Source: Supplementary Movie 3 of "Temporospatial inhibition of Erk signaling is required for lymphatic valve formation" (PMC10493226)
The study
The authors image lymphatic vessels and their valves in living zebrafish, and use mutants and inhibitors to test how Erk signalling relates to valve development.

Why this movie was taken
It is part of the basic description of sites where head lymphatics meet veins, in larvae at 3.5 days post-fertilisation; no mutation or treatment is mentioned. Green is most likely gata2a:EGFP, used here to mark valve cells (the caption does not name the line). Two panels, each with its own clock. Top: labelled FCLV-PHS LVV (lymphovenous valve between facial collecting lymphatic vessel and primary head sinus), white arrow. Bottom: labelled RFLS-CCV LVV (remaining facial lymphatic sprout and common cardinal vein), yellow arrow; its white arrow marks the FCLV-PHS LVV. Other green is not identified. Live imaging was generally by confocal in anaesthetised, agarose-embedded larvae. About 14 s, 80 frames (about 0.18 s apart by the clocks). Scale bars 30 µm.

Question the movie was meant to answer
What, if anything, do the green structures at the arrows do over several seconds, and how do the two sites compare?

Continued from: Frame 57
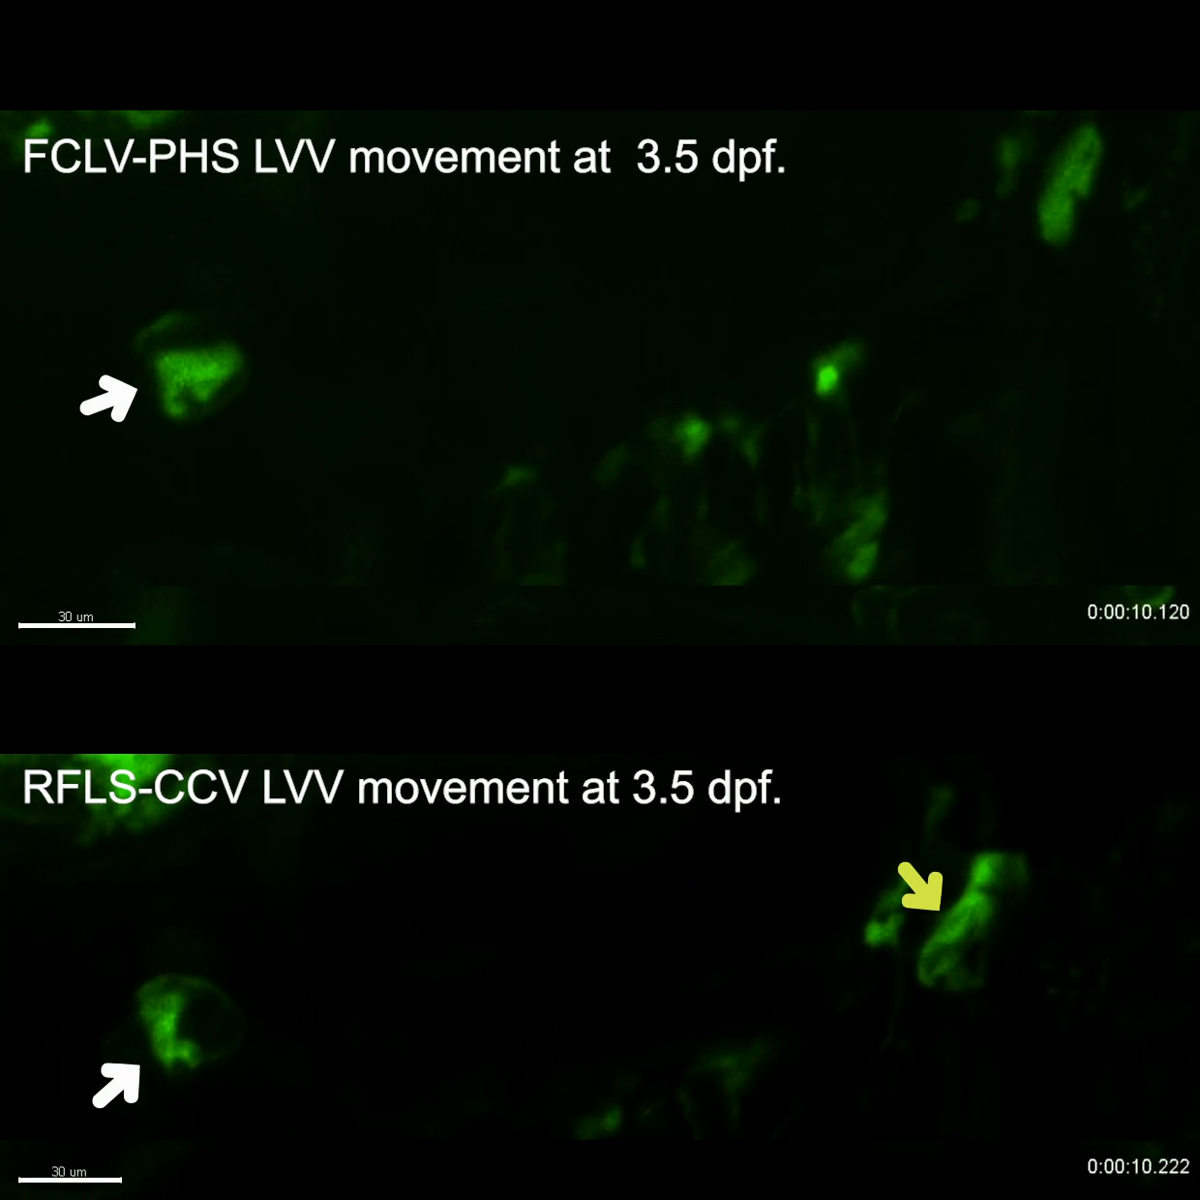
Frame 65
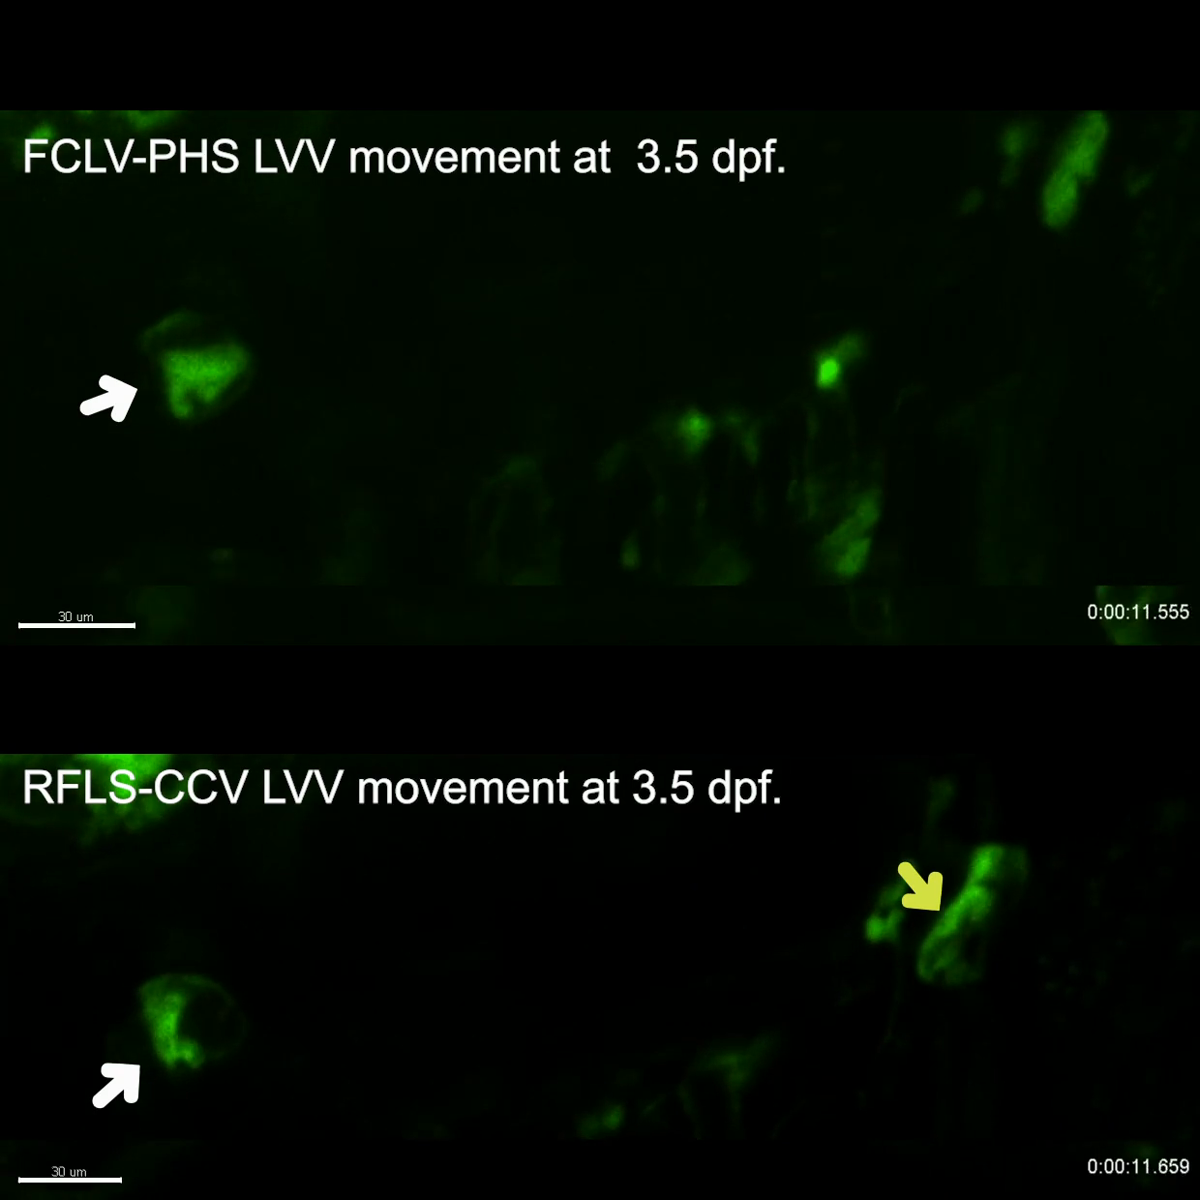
The FCLV-PHS valve cells part incompletely twice. A faint dark seam divides the two bands at 10.48 s, is gone at 10.62 s, returns at 10.84 s and is gone again by 10.98 s, after which the cells stay in the packed, notched wedge. These seams are shallower than the clefts seen before, so the samples may have caught leaflets on the way apart or together, or a weaker separation. The tissue around the valve also keeps being rocked: a labelled cell about 90 µm away dims at 10.62 s and is bright again at 10.84 s as cells farther off are displaced and return. Such cells are being carried through focus and back, as a heartbeat would do, rather than changing their reporter expression.

The RFLS-CCV inner band stands out in the interior in every sample from 10.37 to 11.44 s, then draws about halfway back toward the oblique edge by 11.66 s. The valve is carried 3–3.5 µm at 11.44 s without losing its bowed form. The lower FCLV-PHS valve keeps its form around its dark space, so nothing here shows opening or flow.

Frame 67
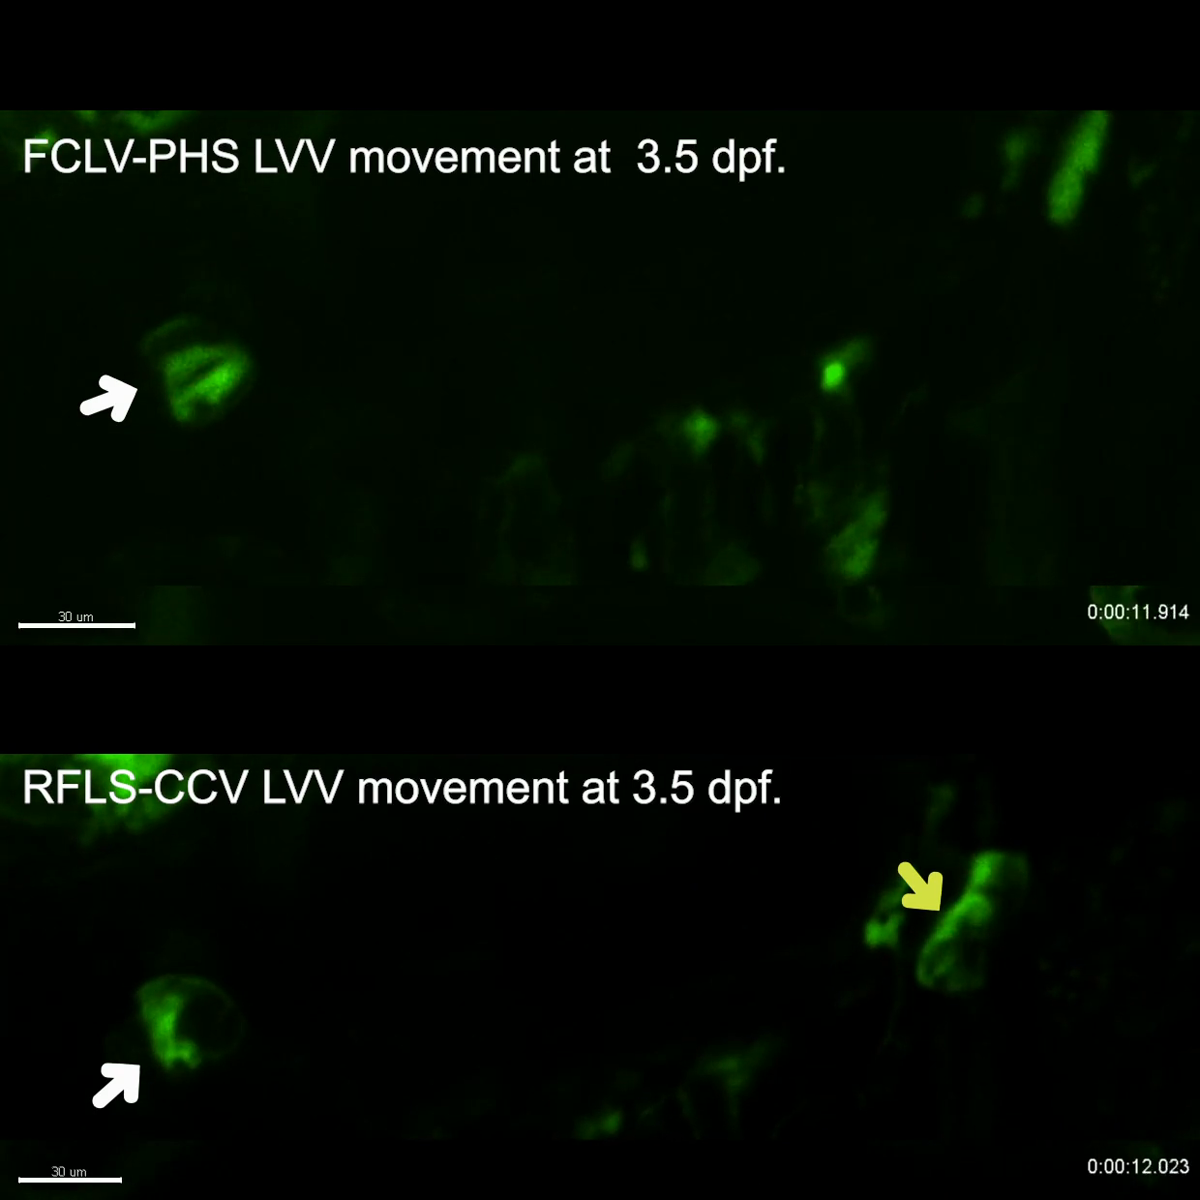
The FCLV-PHS valve cells part again: they are still packed in the notched wedge at 11.70 s, but by 11.91 s a dark oblique cleft separates two bands that stay joined at one end. Here the cleft does coincide with displaced tissue. The elongated cell, over 200 µm away, has been some 4 µm from its resting place since 11.56 s, and other labelled cells shift by 1.5–2.5 µm and the valve's outer rim by 1–1.5 µm as the bands part. The same displacement at 11.56 and 11.70 s opened no cleft, so rocking alone is still not sufficient. A leaflet swinging away from its partner on a fixed hinge fits best, probably driven by a brief pressure difference, although tilt through focus is possible. The intervals between this and the preceding separations are uneven, so the bands may not part on every beat.

At the RFLS-CCV outlet, the inner band is out in the interior at 11.81 s and lies tightly against the oblique edge by 12.02 s, leaving a darker interior. Its upper end keeps a bend. The outer wall and adjacent patch move less than 1 µm over this stroke, so it is local bending. The lower FCLV-PHS valve is essentially unchanged. With separate clocks, the two movements cannot be called synchronous.

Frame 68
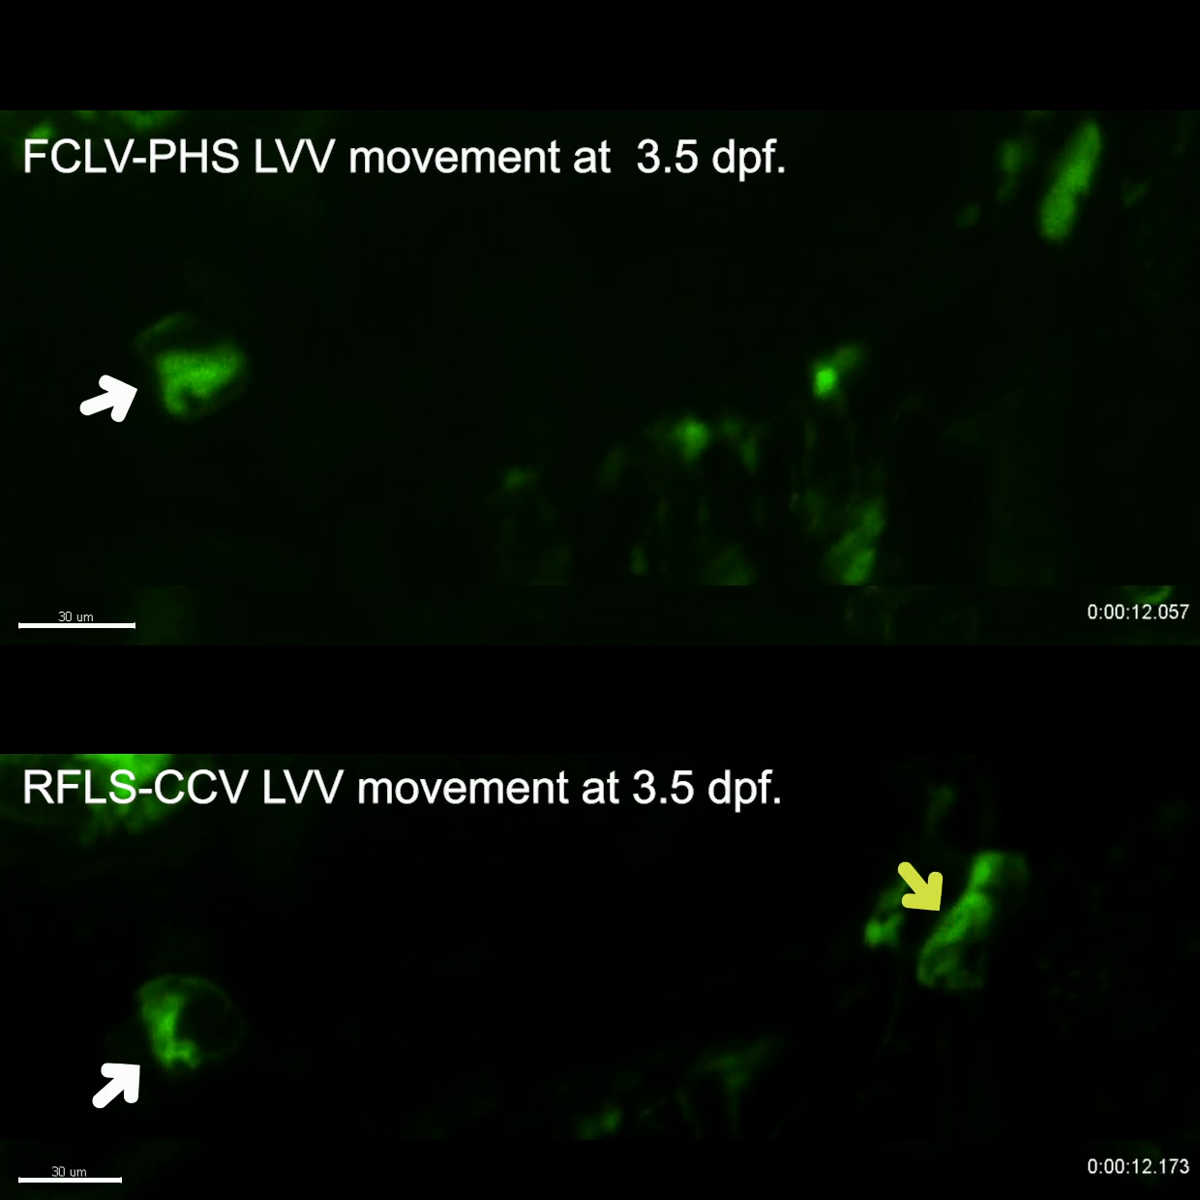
The FCLV-PHS valve cells come back together within 0.14 s: the oblique cleft is gone, the two bands again form one packed wedge, and the notch reappears where the lower band had reached. The valve was packed at 11.70 s and is packed again at 12.06 s, so this separation lasted less than about 0.36 s. That is short enough for one phase of a heartbeat and suits an elastic leaflet pushed back by a reversed pressure difference. The surrounding tissue returns to its resting place as the bands close, the elongated cell by 4–5 µm, the intermediate cells by 2–3 µm and the valve by about 2 µm. One heartbeat may therefore drive both, although passage through focus could contribute to this closure.

The RFLS-CCV inner band swings out from the oblique edge into the interior within the 0.15 s since 12.02 s, while the outer wall and adjacent patch stay in place. With the valve itself still, this is a full local stroke of the flap. The lower FCLV-PHS valve is unchanged.

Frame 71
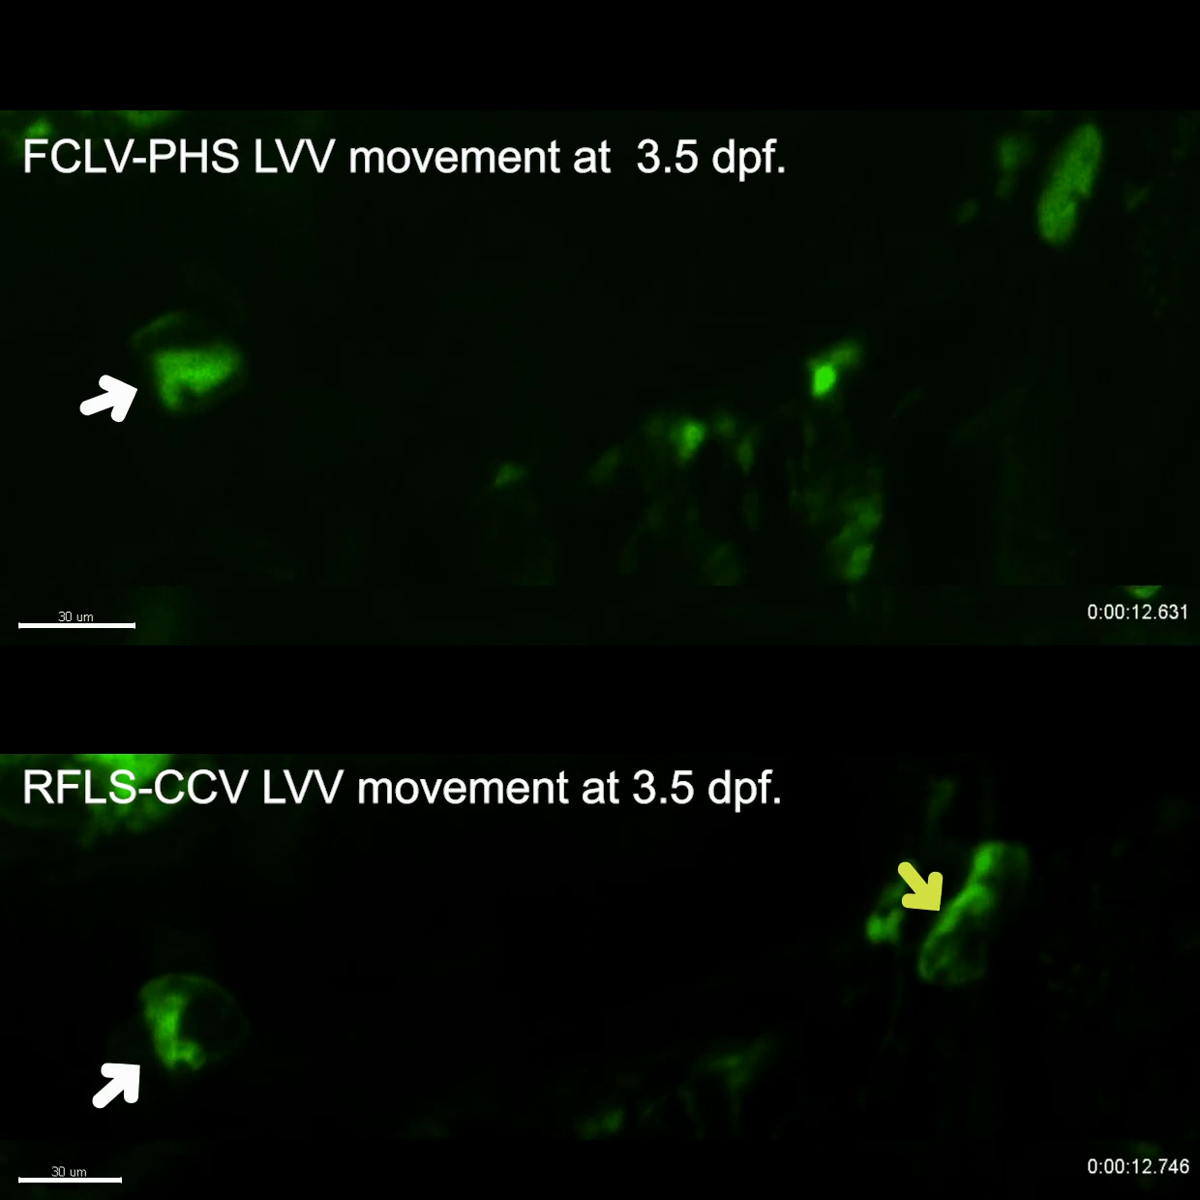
The FCLV-PHS valve cells part and close once more, only one short cycle after the last separation. Packed at 12.06 s, they show the dark cleft between two bands at 12.27 s and the notched wedge again by 12.42 s, which persists at 12.63 s. The outer rim and other labelled cells hardly move as the cleft appears, again favouring local leaflet bending. Clefts at 11.91 and 12.27 s are 0.36 s apart, like the pair at the start and the two partial separations near 10.5 and 10.8 s, so the bands can part on successive beats. Each pair is followed by a packed sample where a third was due, and the pairs come at uneven times, so the opening is probably irregular, although a changing heartbeat slipping past the sampling remains possible.

The RFLS-CCV inner band lies against the oblique edge at 12.39 s, reaches into the interior at 12.53 s and lies back by 12.75 s, leaving a darker interior. The valve is also carried 2–3 µm in this last step, so some of this is tissue motion. The lower FCLV-PHS valve keeps its form, and flow remains unseen.

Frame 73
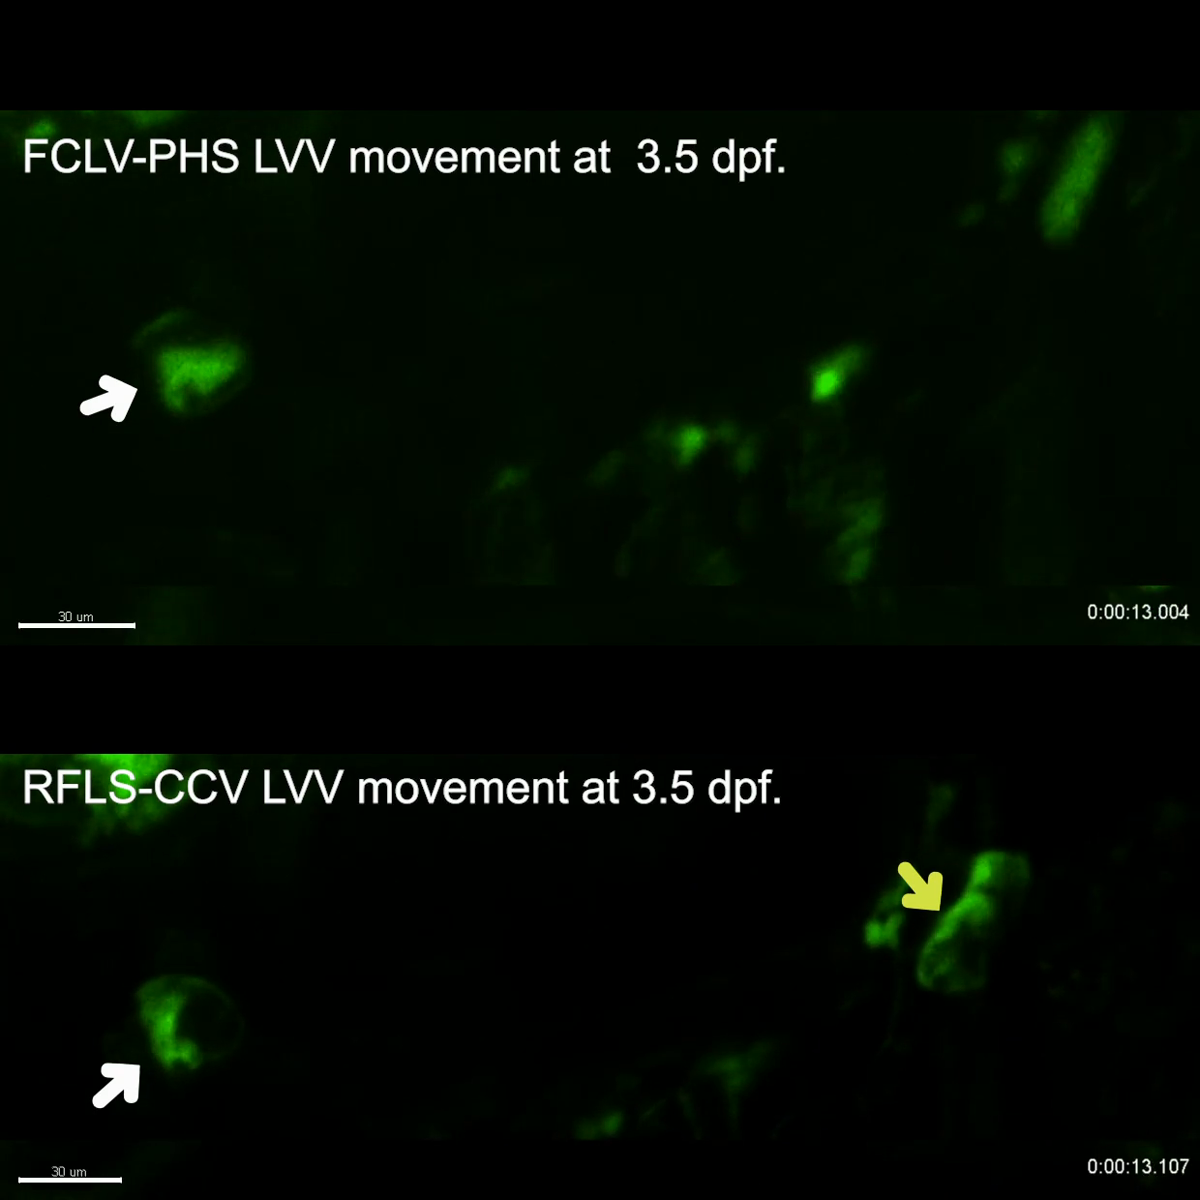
The FCLV-PHS valve cells stay closely packed, keeping the notched wedge at 12.77 and 13.00 s. No cleft returns, so the bands are again caught only in their joined phase, whether because they did not part or because a brief separation fell between samples. The surrounding tissue is not still: by 13.00 s the elongated labelled cell looks narrower and the cell between it and the valve has changed outline, probably because the heartbeat tilts them through focus. Once more, tissue motion occurs without parting the bands.

At the RFLS-CCV outlet, the inner band reaches into the interior by 12.89 s, then draws fully back against the oblique edge by 13.11 s, keeping a bend in its upper part. The valve settles back by about 2 µm up to 12.89 s but moves little more than 0.5 µm as the band draws in, so this stroke is local leaflet bending rather than transport of the whole valve. The lower FCLV-PHS valve keeps its form.

